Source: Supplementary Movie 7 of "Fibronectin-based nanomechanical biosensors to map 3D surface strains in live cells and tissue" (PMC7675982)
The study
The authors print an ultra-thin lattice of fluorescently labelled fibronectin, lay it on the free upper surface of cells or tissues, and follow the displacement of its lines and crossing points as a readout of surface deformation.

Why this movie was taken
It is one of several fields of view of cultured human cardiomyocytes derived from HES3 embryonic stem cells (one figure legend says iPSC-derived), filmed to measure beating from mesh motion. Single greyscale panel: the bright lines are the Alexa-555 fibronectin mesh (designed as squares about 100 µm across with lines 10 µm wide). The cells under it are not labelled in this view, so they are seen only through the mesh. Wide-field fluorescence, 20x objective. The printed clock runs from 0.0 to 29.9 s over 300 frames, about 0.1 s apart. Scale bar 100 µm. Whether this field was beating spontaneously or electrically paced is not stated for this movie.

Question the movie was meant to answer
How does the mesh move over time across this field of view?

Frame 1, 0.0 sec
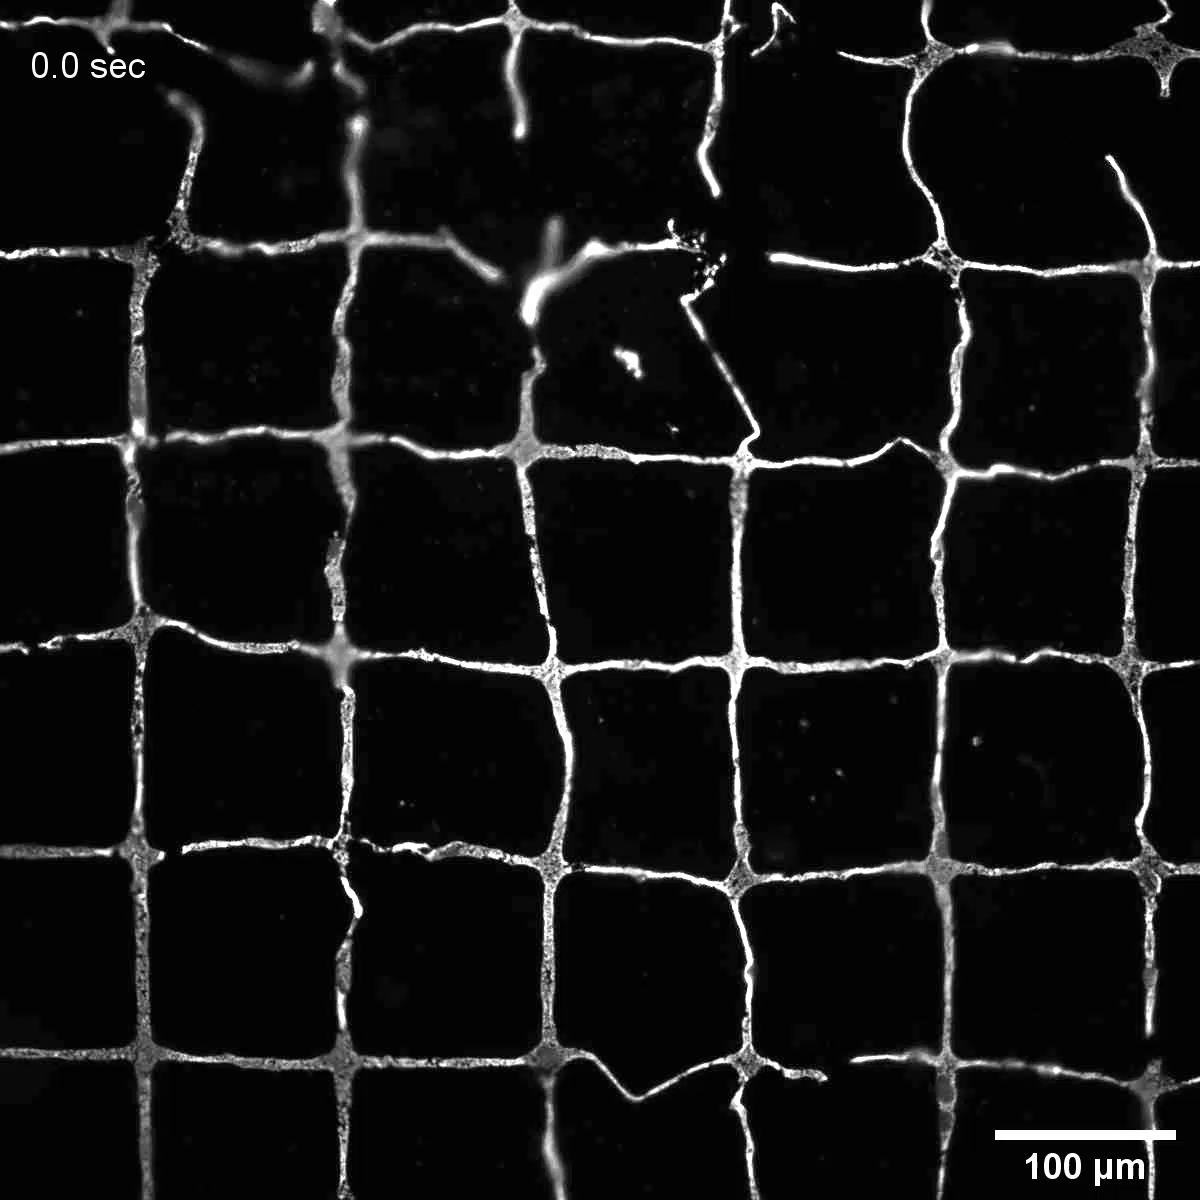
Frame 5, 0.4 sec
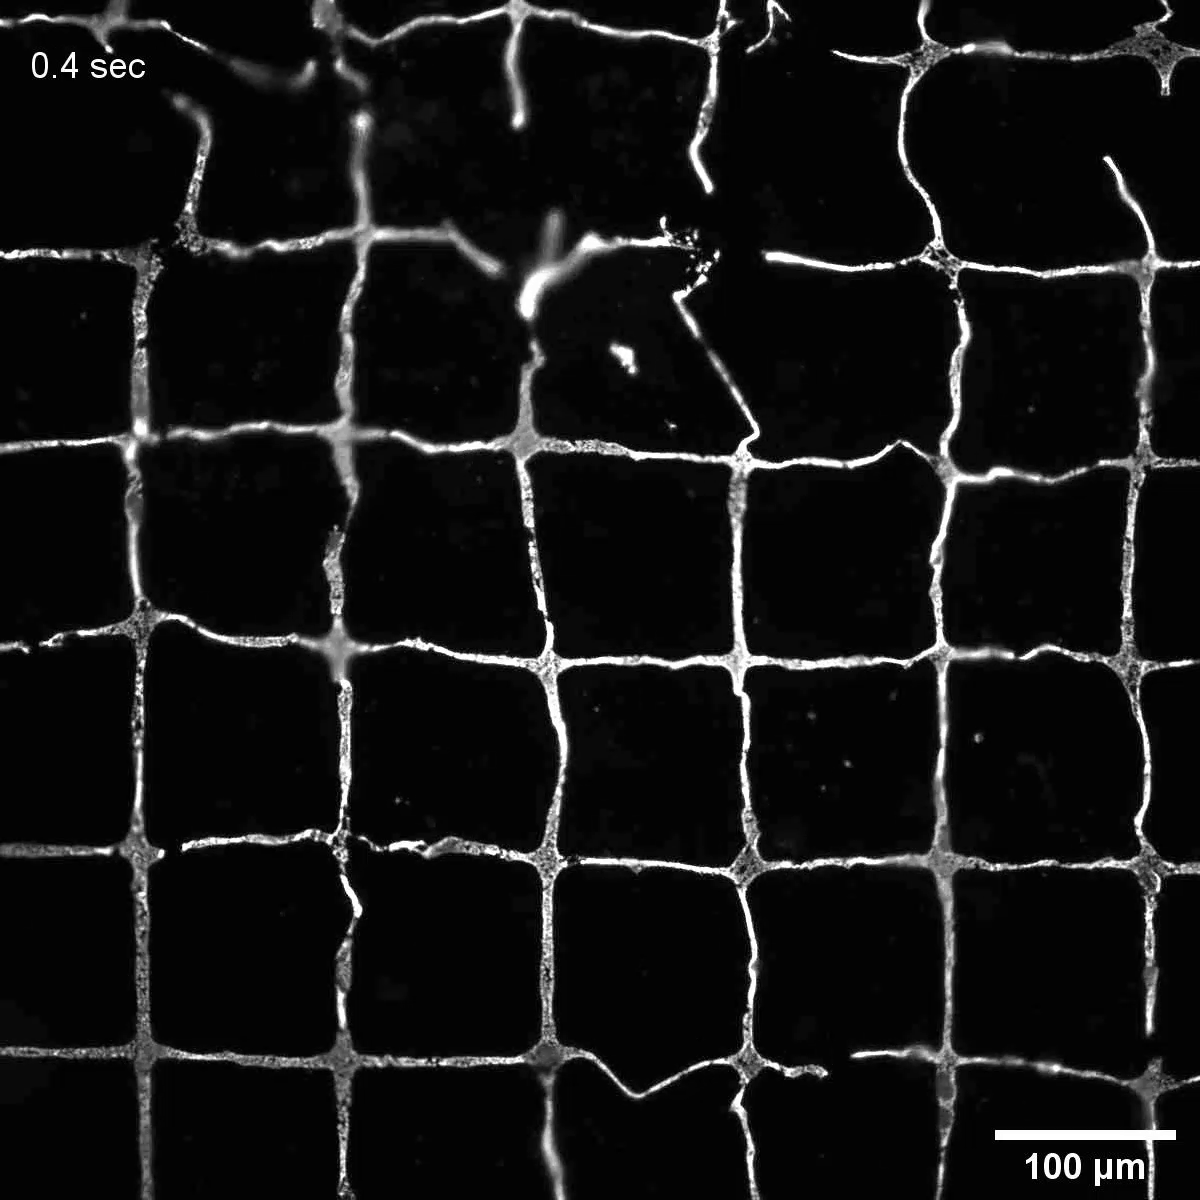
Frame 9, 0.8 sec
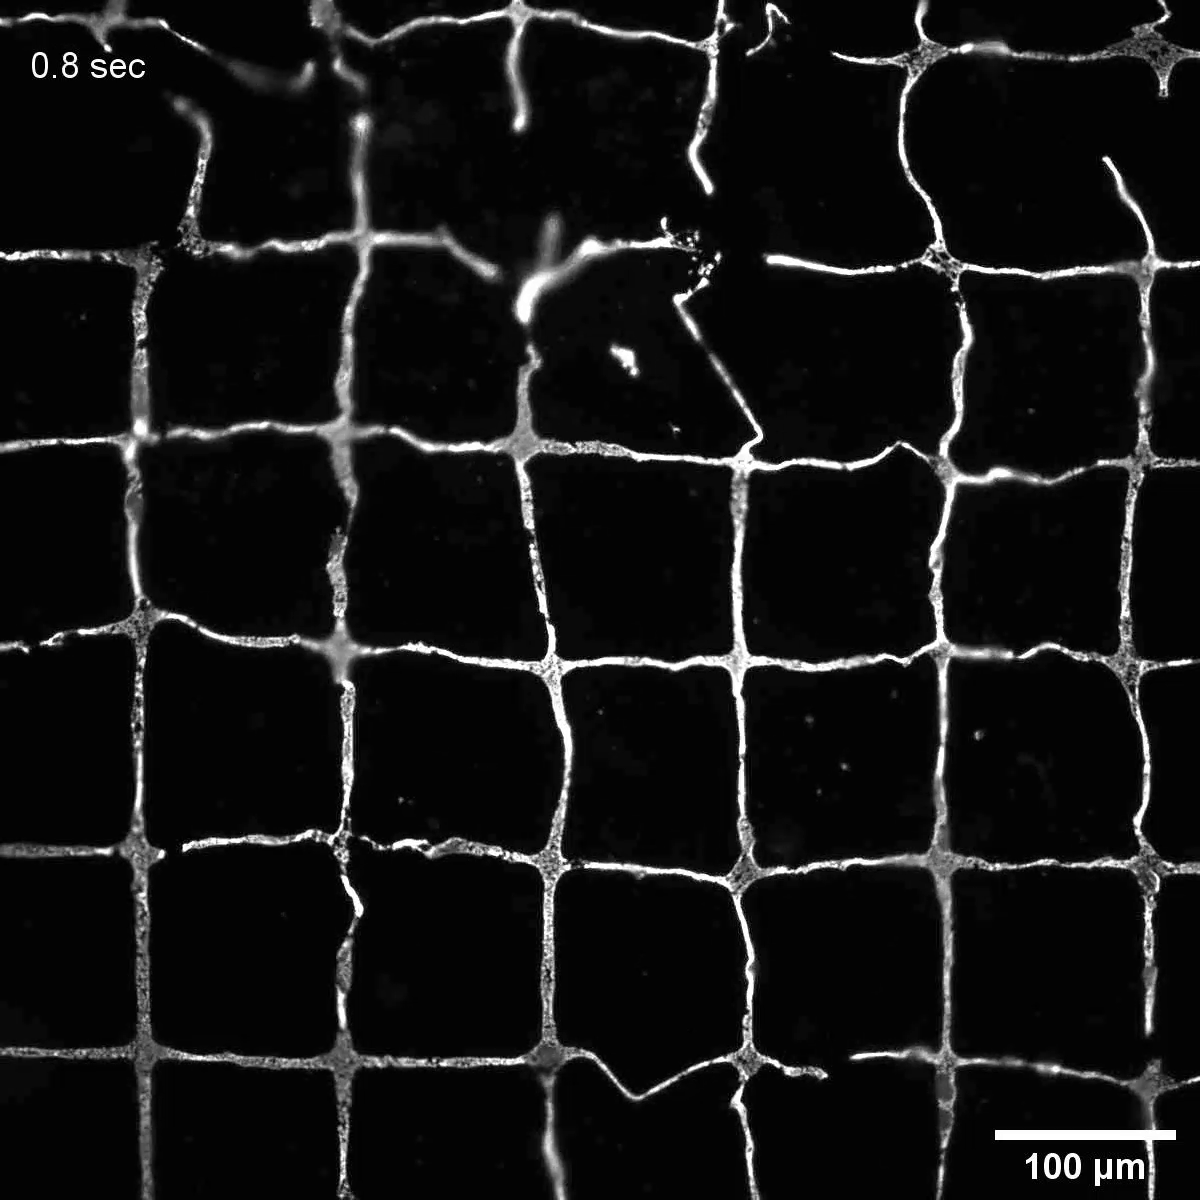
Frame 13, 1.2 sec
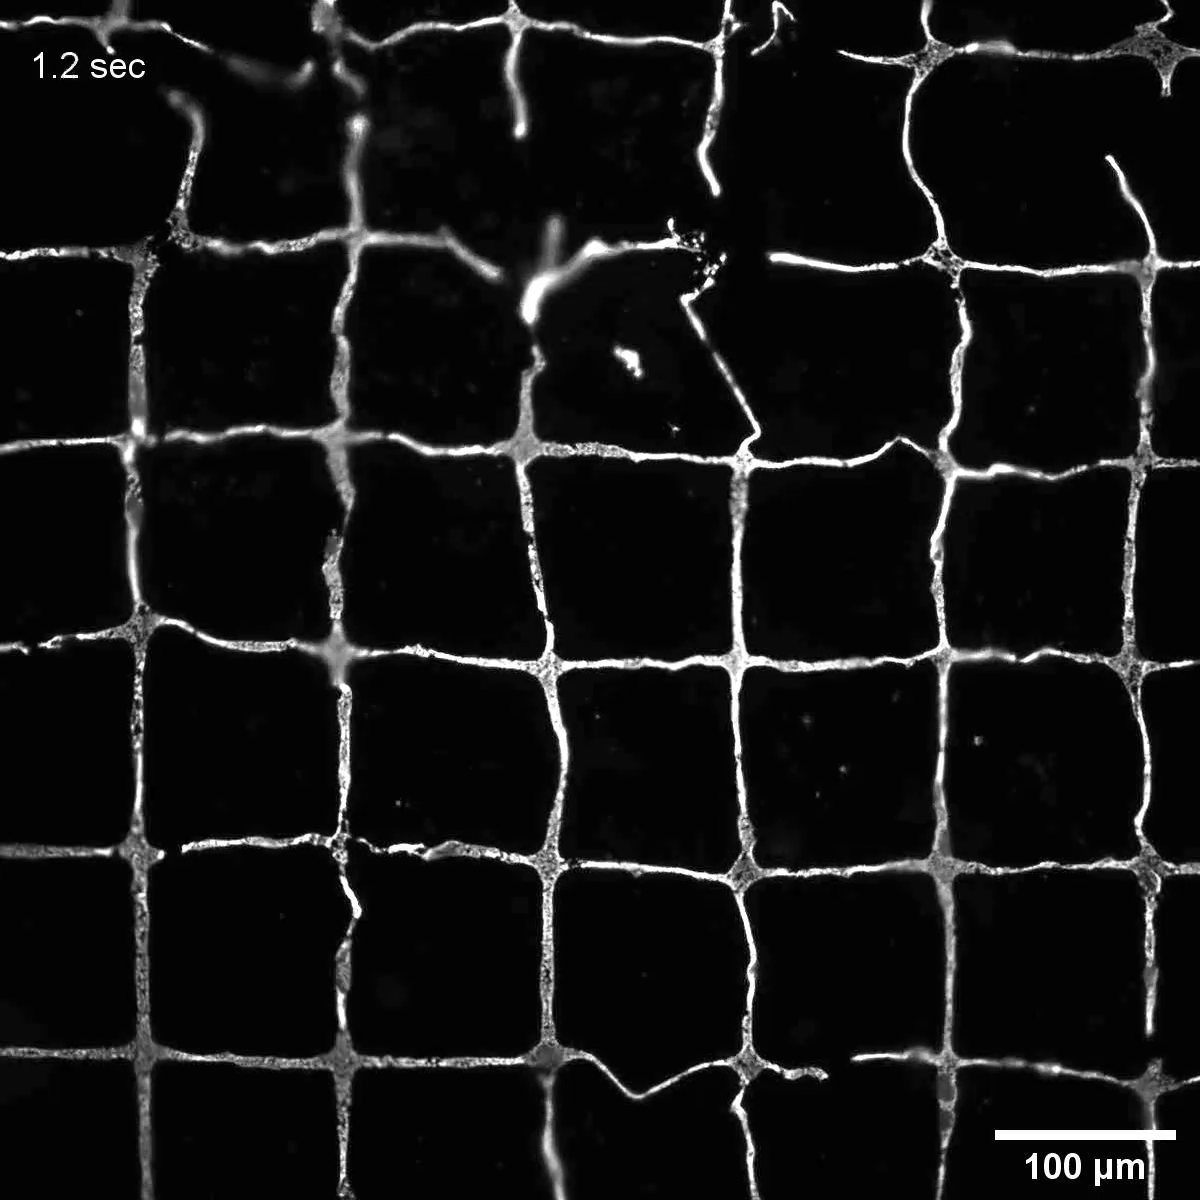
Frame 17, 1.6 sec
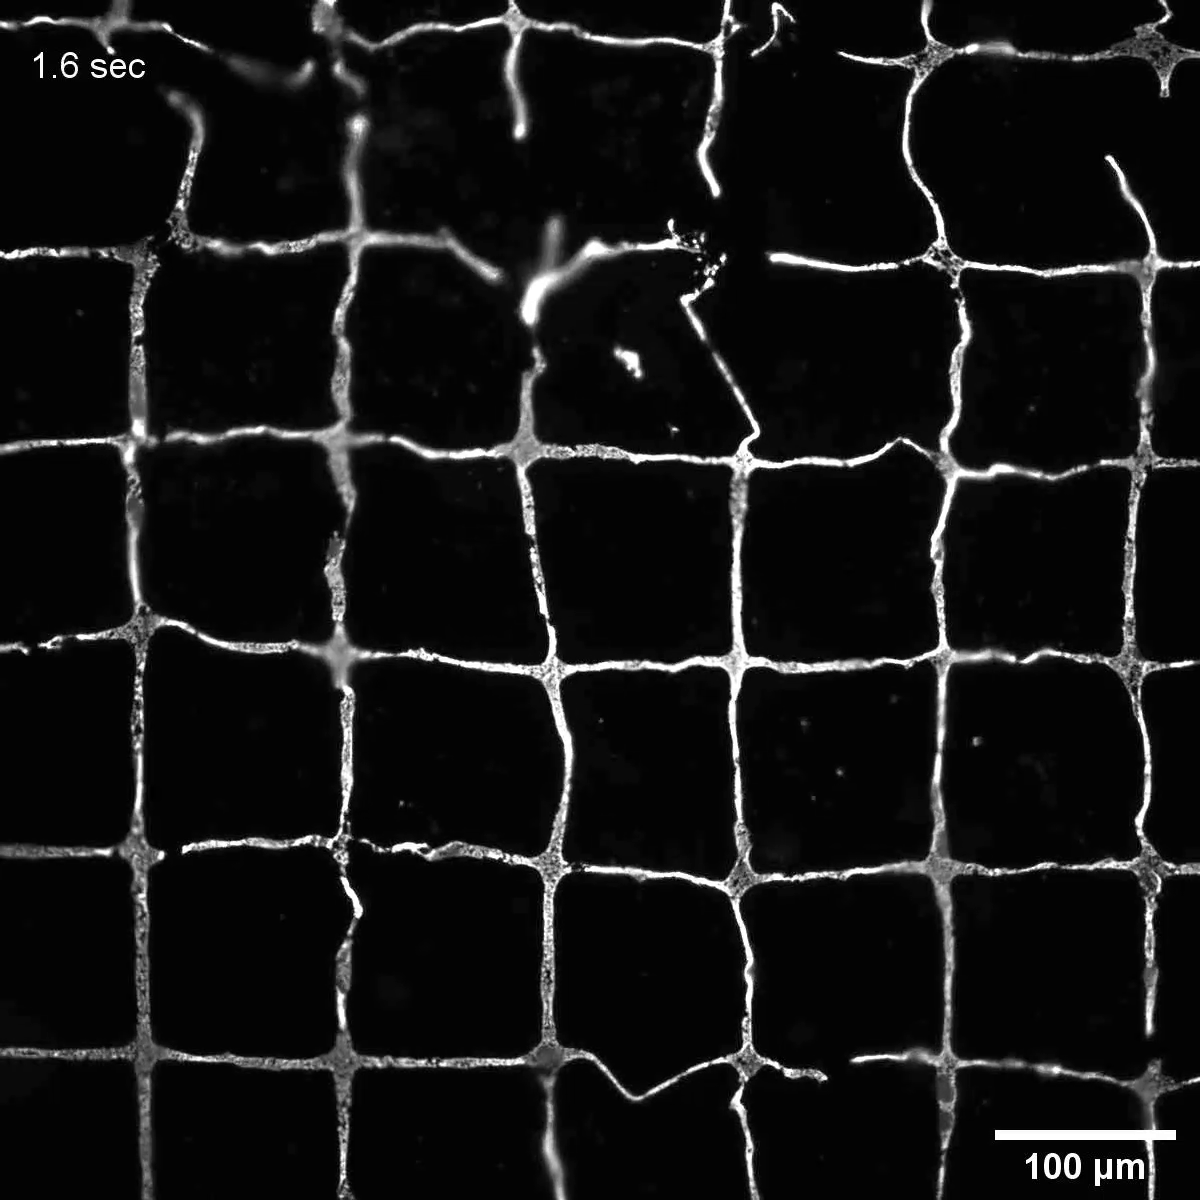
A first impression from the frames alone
Central impulses seem to excite the tear group only about 1 s or more after its last beat, with a lag that may shorten. In the locked part, the mid-cycle central contraction starts about 0.85-0.9 s after a tear beat and never triggers one. After the break, central contractions about 0.55-0.9 s after a tear beat (22.4, 24.4 and 27.4 s) also fail, while those about 1.1-1.3 s after it (21.6, 26.3 and 29.4 s) are followed by a tear beat. The lags go roughly 0.25, 0.2 and 0.1 s as the wait lengthens. A threshold with latency that falls as tissue recovers is typical of a weak junction or refractory tissue, and would explain the two-to-one ratio as exit block. A limit near 1 s looks long for simple action potential refractoriness, so poor coupling is a better guess. The lag trend rests on three beats at 0.1 s sampling.

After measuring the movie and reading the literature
Late beats jump between two heart-cell groups
In one sheet of cultured human heart cells, three central beats that came more than about one second after a neighbouring group's last beat were each followed by an early beat of that neighbour, while 16 central beats that came sooner were not; in the regular part of the movie it is the neighbour that moves first.

What could not be tested comes first: this view has no voltage, calcium or pacing, so cause is inferred from timing alone, and only three events carry the main claim.

The first reader proposed that a central group excites the group round the mesh tear only about a second after that group's last beat. Tracking confirms the timing. The groups have separate convergence fields. In 19 tear intervals there is one lone central beat each. Sixteen, at waits of 0.62-0.95 s, were not followed; 13 of these share one locked phase. Three, at 1.10, 1.22 and 1.34 s, were each followed by a tear beat 0.21, 0.16 and 0.105 s later. These end the three shortest tear intervals, 5.7, 4.3 and 2.7 SD below the rest. The shortening lag is suggestive only: constant lag with 0.03 s noise gives it in 3% of simulations.

The account of the two-to-one ratio needs changing. In the regular stretch the paired central beat does not precede the tear beat in 13 of 14 cycles. Held-out templates put it 0.125-0.175 s later with the best-fitting assumption, and 0-0.125 s later with worse ones. The size is therefore uncertain, and a model with no paired beat in the tail, which fits the tail worse, would not need one. The same method recovers central-first order in 3 of 3 left-out events. So the tear group does not look like a follower answering every second central impulse.

I favour phase resetting between two spontaneous groups across a slow link (about 0.6). The tear intervals containing the three off-lock failures are long (z 2.6, 3.0, 0.8), as early stimuli would predict, but there is no interval free of central beats for a baseline. Poor coupling, refractoriness and mechanical pull remain open.

Movie 6 gives partial support: 22 failures up to 1.19 s and 19 follows from 1.30 s at one site, but two exceptions at a second. The other movies opened have no two groups.

The paper maps dominant frequency and notes sharp borders; Region 3 is not plotted, and Fig. 4 and Supplementary Figs 6 and 7 show no timing between groups. The nearest result opened, PMC12900431, measured phase response curves in hiPSC-cardiomyocyte spheroids, with a switch at phase 0.38-0.71; here it lies at 0.61-0.71. What is left as new is a natural instance in one sheet with the order reversing. Pacing the centre at scanned delays with voltage imaging, with and without contraction blocked, would decide.

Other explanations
1. Weak junction, exit block giving the 2:1 ratio (first reader). For: lags of 0.1-0.2 s over a few hundred micrometres are long, so a slow link is likely. Against: T is not after C in 13 of 14 locked beats, so T is not a follower answering every second C impulse. As the full account 0.12. Poor coupling and pacemaker phase cannot be separated here, and a limit near 1 s does not by itself require poor coupling.
2. Plain refractoriness of T: action potential not measured; T contraction lasts about 0.5-0.6 s, below the limit. Does not predict delayed T after failed beats, but that delay is weak. 0.1.
3. Mechanical triggering: C tugs T's cells. Not excluded, since the mesh sees only motion. 0.08.
4. Third site driving both, or coincidence. A common driver with fixed delays would not reverse the order (T first or level in the lock, C first in 3 of 3). If the true lock lag is zero this argument weakens. Coincidence is unlikely for the first two (5.7, 4.3 SD), possible for the third. 0.08.
5. Tracking artefact: no repeated frames; held-out C-first events recovered in 3 of 3. 0.02.

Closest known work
PMC12900431 (opened in part): phase response curves of hiPSC-cardiomyocyte spheroids (six). Same: early stimuli do little or prolong the cycle, late ones shorten it; switch at phase 0.38-0.71 (ours 0.61-0.71); a hook just past the switch; 2:1 locking and modulated parasystole with conduction delay. Differs: imposed light stimuli, voltage imaging, one-way drive. Left as new: the same rule between two natural groups in one sheet, read from motion, with the order reversed between lock and break.
PMC7675982 (source; opened): different rates with sharp borders, no timing relation.
PMC4201087 (not opened, abstract only): gap-junction uncoupling and block, background for rival 1.
PMC5797104 (not opened, abstract only): mechanically entrained cardiomyocytes, background for rival 3.

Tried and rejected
Wrong polarity at C site (760,560) in a check gave relaxation times; corrected in a check. C timing against T interval in the lock: r 0.65 over 13 beats, but both share the previous T onset, so not used. No paired C beat: worse fit, 0.093 against 0.064 at +0.15 s; C before T by 0.1 s 0.115. The known-onset check of a check was in-sample, so a held-out one was added; in a check the 26.40 s row used the wrong event index (invalid, redone). Tail templates without any paired C beat fit the tail worse (0.165) and then need no paired C in the lock, so the paired beat itself is model-dependent on that choice. First Movie 6 run failed for memory, rerun in a check.

